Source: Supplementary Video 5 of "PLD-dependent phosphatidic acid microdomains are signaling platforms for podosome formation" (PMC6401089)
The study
The authors use human dendritic cells grown from blood monocytes. These cells make podosomes, adhesive and protrusive structures with an actin-rich core. The study asks what phospholipase D (PLD1 and PLD2) and its lipid product, phosphatidic acid (PA), do in podosome formation and upkeep, using PLD inhibitors, a fluorescent PA sensor and live imaging.

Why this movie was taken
To film PA and actin together at the cell membrane facing the glass. No drug treatment is stated for this movie. The cell expresses GFP-PASS (PA sensor) and LifeAct-iRFP (labels F-actin). Three panels show the same cell: left GFP-PASS in grey, middle actin in grey, right the merge with GFP-PASS green and actin magenta. Imaging is TIRF, which lights only a thin layer next to the coverslip. The printed clock runs from 0 to 9 min over 151 frames; the caption instead gives 23 min at one frame every 0.5 s, so the exact frame interval in this file is unsure. No scale bar is visible in the frames shown.

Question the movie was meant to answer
How is the PA sensor distributed at the membrane over time, and how does this compare with actin?

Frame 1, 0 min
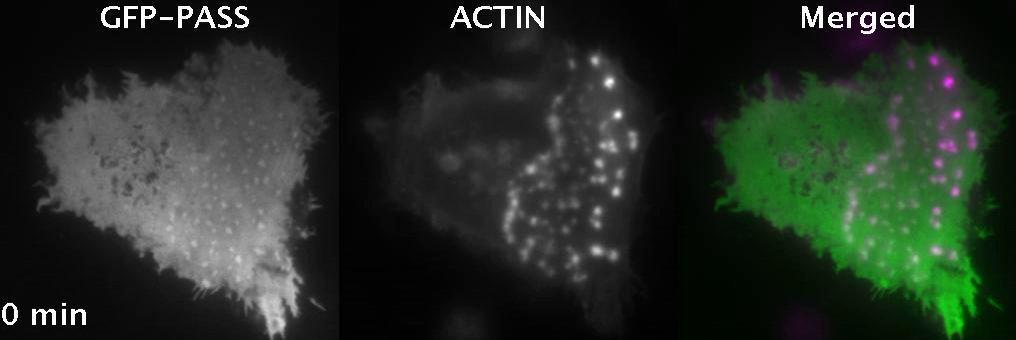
This human dendritic cell grips the glass with podosomes, each an actin core that, from other work, is rich in Arp2/3, ringed by integrins and adaptor proteins, and linked to its neighbours by myosin IIA-bearing filaments (PMC5062568). The cores push and retract, assembling and dissolving within minutes, so the cell can probe and degrade matrix as it migrates. PLD1 and PLD2 cut phosphatidylcholine to make PA, a lipid that can recruit proteins and promote PIP2 synthesis, giving it plausible routes to actin control. The movie asks whether PA concentrates where podosomes form and turn over.

At the start the cell is well spread and polarised: LifeAct marks dozens of cores packed into one side, with dense rows along the cluster's borders and almost none in the rest of the cell. GFP-PASS covers the whole ventral membrane, so accessible PA is not confined to podosomes, but PASS spots sit on most cores. Compared with the membrane just around them, the cores richest in actin carry the stronger spots (about 15% above surroundings, against 9% at the weakest cores), although one very strong core near the top has only a weak one. The broad PASS gradient, highest in the fringed, actin-poor tapered corner, may be partly uneven illumination. Because TIRF also favours membrane pressed to the glass, the spots could partly reflect cores pushing membrane downward; likewise, the PASS-poor patches in the podosome-free region are probably membrane lifted off the glass.

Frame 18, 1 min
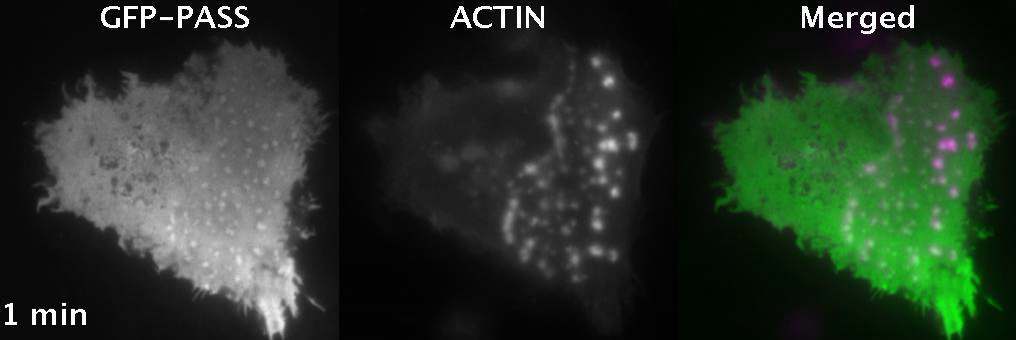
The podosome cluster holds its place while individual cores are remodelled within it, as expected if actin polymerisation and disassembly nearly balance across the cluster. Most LifeAct cores keep their positions, but the strongest cores near the upper and lower outer margin lose about a third of their actin, while a group midway along that margin strengthens by a similar amount and crowds together.

PASS follows part of this. At the strengthening group its spots also gain over the surrounding membrane, so sensor and actin rise together there. At the weakening upper cores PASS changes little, so the link is not strict, and PA accompanies established podosomes rather than appearing only as a brief pulse.

PASS also brightens by about 15% over the whole cell, in nearly the same proportion in the podosome cluster, the tapered corner and the podosome-free region. A change this uniform probably reflects illumination or the amount of sensor rather than PA made at one site. In the podosome-free region, the PASS-poor patches change outline and gain curved rims, fitting membrane that shifts its contact with the glass, though vesicles underneath could contribute. The cell body barely moves; only small edge lobes reshape.

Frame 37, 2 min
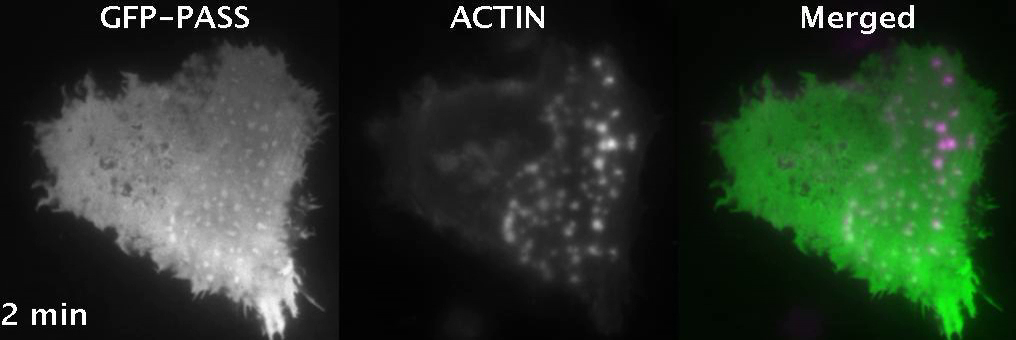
The dendritic cell is redistributing actin within a stationary podosome cluster. Along the upper inner border, the nearly continuous LifeAct band gradually fades and breaks into separate spots, while small cores appear or strengthen between it and the outer margin. More faint cores emerge beside the lower outer margin. The crowded pair midway along that margin brightens further, joined by a strengthening core next to it, as several neighbours weaken. Loss and gain side by side suggest local control of assembly, probably a shifting balance between Arp2/3-driven branching and disassembly. Some new cores may have split from older ones, but this cannot be resolved here.

PASS matches several of these changes once the broad gradient across the membrane is discounted. The brightest actin pair carries one of the clearer PASS spots, about 20% above its surroundings, the core joining it gains PASS, and PASS weakens along part of the fading inner band. Sensor enrichment therefore seems to rise and fall with individual podosomes, though it also reports membrane proximity.

In the podosome-free region, diffuse actin patches change shape and a faint arc sharpens at its upper border, probably cortical actin shifting nearer the glass. The cell's outline barely moves.

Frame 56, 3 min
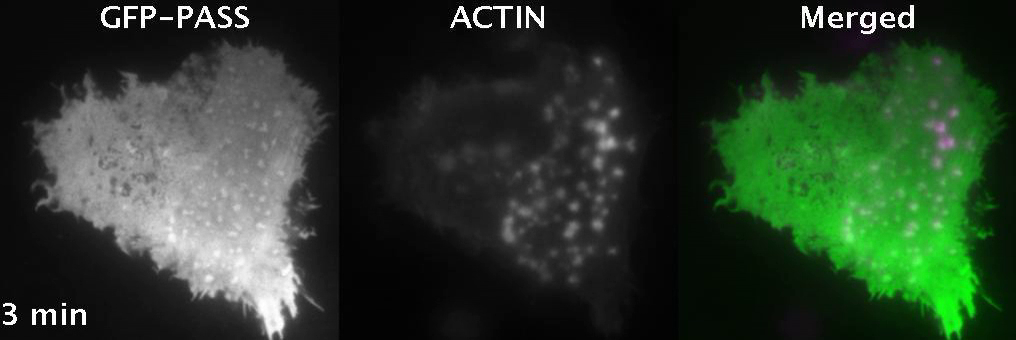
The podosome cluster stays anchored while the burst of actin growth along its outer margin subsides. The crowded LifeAct pair there, which had been strengthening, loses about a third of its actin, and one of the strongest upper cores almost disappears while its neighbours hold. The upper inner border thins further. Lower in the cluster, many cores hold their places, and several become broader or more prominent. LifeAct also dims slowly over the whole cell, as bleaching would do, but since some cores hold up while others vanish, local shifts between polymerisation and disassembly must contribute.

PASS spots largely keep their positions, including the short row along the lower inner border, where they match a persistent row of cores. The dimming outer pair begins to lose PASS contrast, though proportionally less than actin, while a core at the lower outer margin loses both. The PASS brightening continues over the whole cell in similar proportion, so it does not mark the podosomes.

In the podosome-free region, diffuse actin resolves into several soft, rounded patches as the upper arc fades. One or two compact actin points, about as strong as faint cores, now stand out between these patches and the cluster, probably early podosomes or actin on vesicles. Nearby PASS-poor patches rearrange, so membrane contact is probably still shifting there.

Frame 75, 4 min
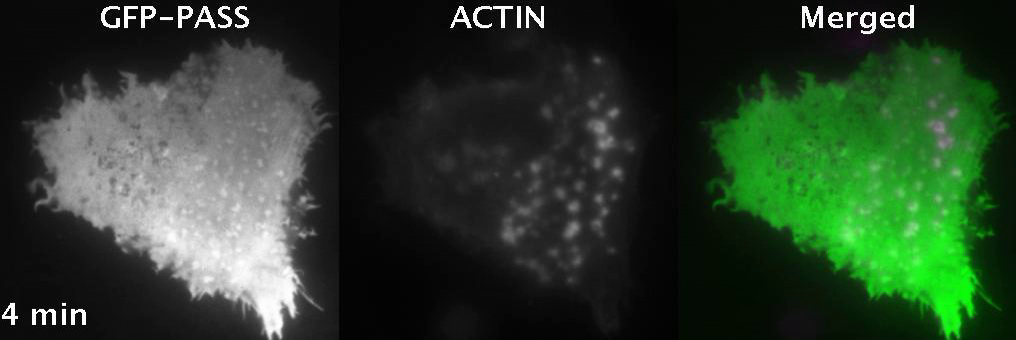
The podosome cluster turns over while keeping its general position: roughly a quarter of its cores are lost in this interval, more than appear. Along the lower inner border, the dense row of LifeAct cores weakens and loosens into separate spots, while many cores deeper in the lower cluster persist. The crowded outer group keeps dimming and the fading upper core is gone, so net actin loss now affects both borders, probably because disassembly there outpaces branching. Overall bleaching adds to the fading.

PASS falls with actin at these sites. In the weakening lower inner row and the crowded outer pair, the spots lose about half their contrast with the surrounding membrane. In the row, the excess over the surroundings also shrinks outright, so the brighter background is not merely hiding the spots. This fits PA-sensor enrichment declining as podosomes weaken. Elsewhere in the cluster, PASS spots largely hold their places. The tapered corner has begun to reach the brightest level the file can show, so spots there can no longer be judged.

In the podosome-free region, some PASS-poor patches shrink or reshape, suggesting that lifted membrane is partly settling back onto the glass. The soft actin patches remain diffuse, and the compact points beside the cluster persist.

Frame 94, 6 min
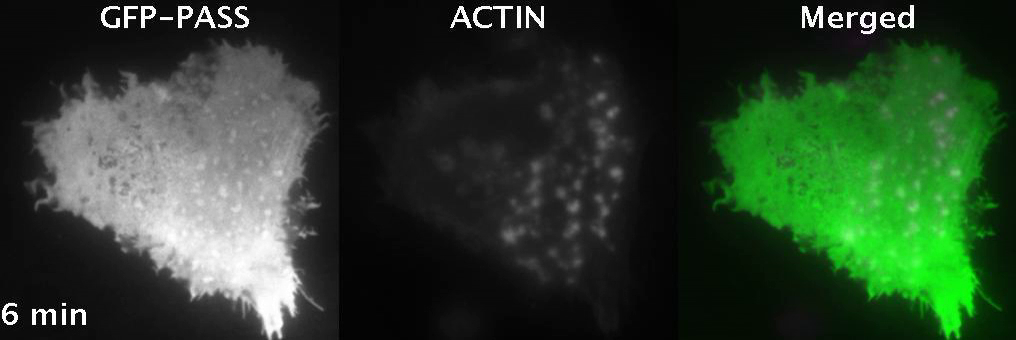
The dendritic cell keeps its podosome cluster in place while a new core grows near the upper outer margin, at a site that held little actin before. As this LifeAct core roughly doubles, the crowded outer group just below it loses more signal and resolves into individual cores, and the lower inner row thins further. Most cores deeper in the cluster persist. Actin is probably being redistributed between neighbouring sites rather than simply lost, although bleaching explains part of the general dimming.

PASS changes in the same directions: it strengthens at the growing upper core and weakens in the outer group and the inner row. A core at the outer margin that keeps its actin also keeps one of the clearest PASS spots. Within the cluster, a PASS spot takes on a crescent shape inside the footprint of a core rather than around it, so PA-sensor or membrane contact may be uneven beneath a single core.

In the podosome-free region, the PASS-poor patches become fainter, supporting continued settling of membrane toward the glass. Soft actin patches there grow rounder, while one compact point beside the cluster disappears and the other weakens.

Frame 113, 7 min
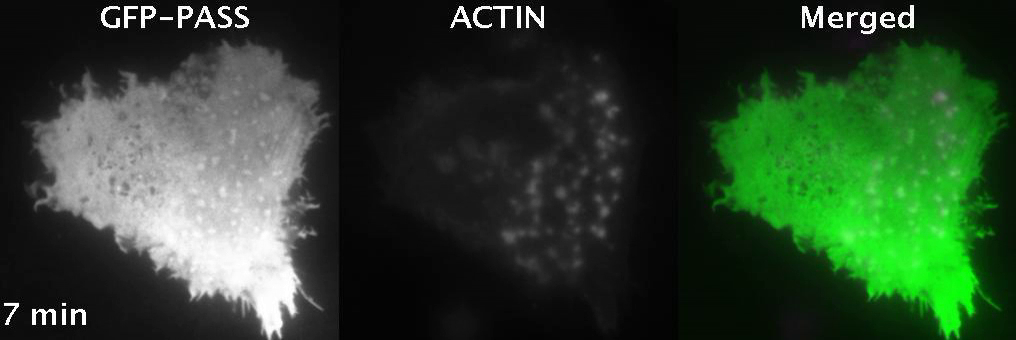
The podosome cluster stays anchored while the new core in the upper outer group continues to grow. This LifeAct core strengthens and broadens as several just below it weaken, so polymerisation can still rise locally late in the recording, and bleaching cannot be the whole explanation for the pattern. About four in five cores last through the interval, and many deeper and lower ones change only slightly in strength.

PASS strengthens with the growing core, to nearly 20% above its surroundings, and weakens in the fading group below it, again linking sensor enrichment to the actin content of individual cores. The crescent-shaped PASS spot fades, and the core above it loses actin and itself takes on a notched, V-like outline, so the crescent belonged to a core that was reshaping and declining. In the lowest part of the cluster PASS has largely reached the top of the display range, so vanishing spots there need not mean PA is lost.

In the podosome-free region, the PASS-poor patches change little in number or total area as individual patches rearrange; membrane contact is probably shifting locally, perhaps with vesicles beneath it. The soft actin patches remain diffuse.

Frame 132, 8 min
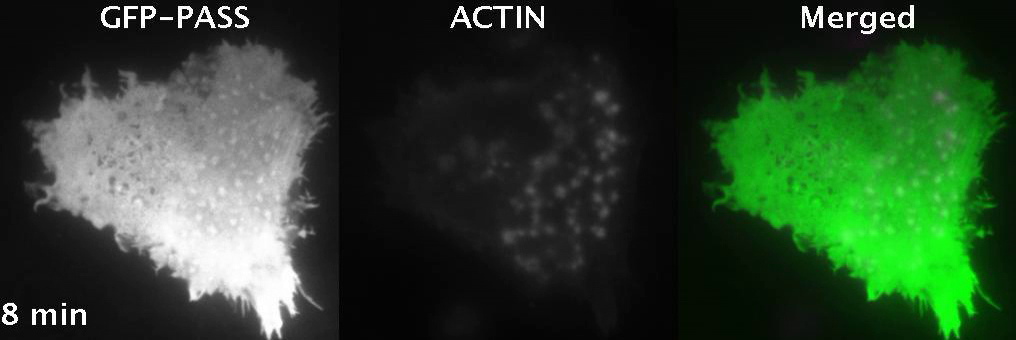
The podosome cluster keeps its general position while about a quarter of its cores are replaced or lost, and a fresh group of compact actin spots appears in the neighbouring podosome-free region. These LifeAct points, about three of them, emerge beside the soft patches nearest the cluster and last to the end of the interval. They are probably small polymerisation sites, either early podosomes or actin on vesicles, and recall the points seen there earlier. They remain within the range of the cluster's weaker cores. The upper outer core remains prominent, having just passed its peak, whereas a long-lived core lower on the outer margin loses about half its actin and some of the lowest cores dim further.

PASS spots persist through the upper and middle cluster, including at the prominent upper core. The new actin points have no PASS peak that stands out from the patchy membrane around them, so actin can become compact here without clear sensor enrichment; such small points may simply hold too little PA to detect. Most PASS-poor patches keep their positions, so membrane contact shows no large shift.

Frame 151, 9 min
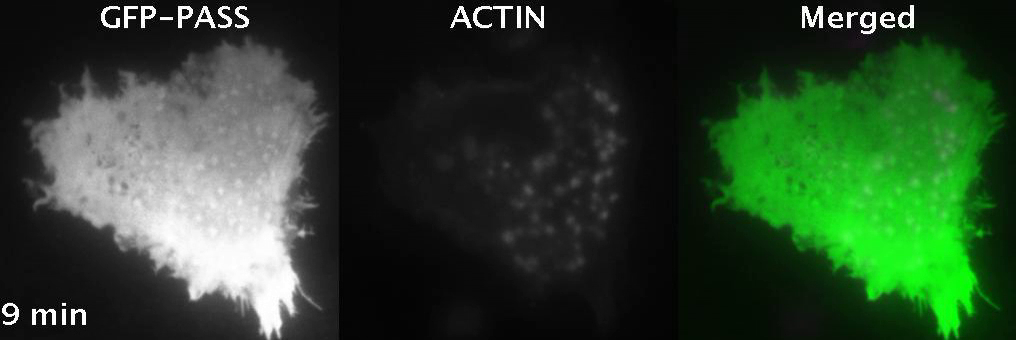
The podosome cluster ends the recording on the same side of the cell but with a smaller footprint, having lost its uppermost and outermost cores; only about a fifth of the cores present at the start can be followed throughout. The upper outer core loses LifeAct while a close neighbour strengthens, and the fading core lower on the outer margin is gone, so actin continues to shift between sites, probably through local changes in polymerisation and disassembly.

In the podosome-free region, the group of compact actin points diverges. One fades, one persists, and one strengthens until, allowing for bleaching, it matches the stronger established cores. It could be a new podosome forming at the cluster's edge, though actin on a vesicle remains possible.

PASS drops at the dimming upper core more than at its neighbour, so the two signals decline together there. Focus softens over this interval, which weakens PASS spots generally and may account for part of the fading of fine PASS-poor patches. Across the movie, PA-sensor enrichment sits on most podosomes and tends to rise and fall with their actin, though not strictly, and membrane proximity could contribute. Without a membrane control or PLD inhibition, this movie cannot show that PA maintains the cores.

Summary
This dendritic cell grips the glass with a podosome cluster that keeps its general position while its actin cores turn over. From other work, Arp2/3-rich cores are linked by myosin IIA-bearing filaments (PMC5062568), while PLD-made PA can recruit proteins and promote PIP2 synthesis. At 0 min, LifeAct marks dozens of cores packed into one side. By 2 min the upper inner row is breaking up and a crowded outer group strengthens; by 4 min that group and the lower inner row are weakening, and more than half of the starting cores can no longer be followed. A new upper outer core grows from about 5 to 8 min and then declines. By 9 min the cluster has lost its uppermost and outermost cores, and about a fifth of the original cores remain. LifeAct falls everywhere through bleaching, with additional loss in the cores. GFP-PASS covers the whole ventral membrane and forms spots on most cores. Its broad signal rises by roughly 1.4 to 1.8 times in every region measured, least where the display saturates, so the rise is not local to podosomes or the tapered corner. Clock times may not be real elapsed times: the clock implies about 4 s per frame.

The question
The movie answers this mostly. PA sensor is present across the ventral membrane, with local enrichments of roughly 7 to 12% at a typical core from 0 to 9 min, whereas actin is far more confined to the cluster. The two signals overlap in place and are moderately linked in strength: cores with more actin tend to carry more PASS, and within a single core the two usually rise and fall together. The crowded outer group, the lower inner row and the late upper core show this clearly. The link is not strict: some strong upper cores lose actin with little PASS change, and small actin points outside the cluster lack clear PASS peaks. PASS changes run level with actin or slightly ahead, by about 10 to 25 s on the clock, a lead too small and broad to prove order. PASS saturation hides spots in the lower cluster from about 6 min, and focus softens near 9 min. In a companion movie a PIP3 sensor, GFP-Akt-PH, is slightly dimmer at cores, so closer membrane alone does not make every membrane sensor form spots; that is a different cell and not a full control. Whether PA starts or maintains podosomes is not tested here.

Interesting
First, PASS strength follows the actin of individual cores and may lead it. PA could help recruit or sustain actin assembly, or the membrane could press down just before actin builds. Confidence is high for the link, low for the lead and its cause; image a PA-binding-dead PASS mutant and a membrane marker with LifeAct at fast, known intervals, then add PLD inhibitors.

Second, neighbouring outer cores strengthen together around 2 min and fade by 4 min, and a new core then grows just above them. In other dendritic-cell work, neighbouring podosomes oscillate in a correlated, wave-like way, explained in a model by actomyosin and shared actin monomers (PMC10202956). Confidence is moderate for the grouping and low for the cause; correlate core intensities against distance, with and without myosin II inhibition.

Third, the podosome-free region holds PASS-poor patches, soft actin patches and compact actin points, seen around 3 to 5 min and again from about 7 min. One late point reaches the strength of established cores. They may be new podosomes at the cluster's edge, actin on vesicles or abortive podosomes. Confidence in the points is high, in their identity low; combine TIRF with interference reflection, endosome markers and vinculin, which would ring true podosomes.

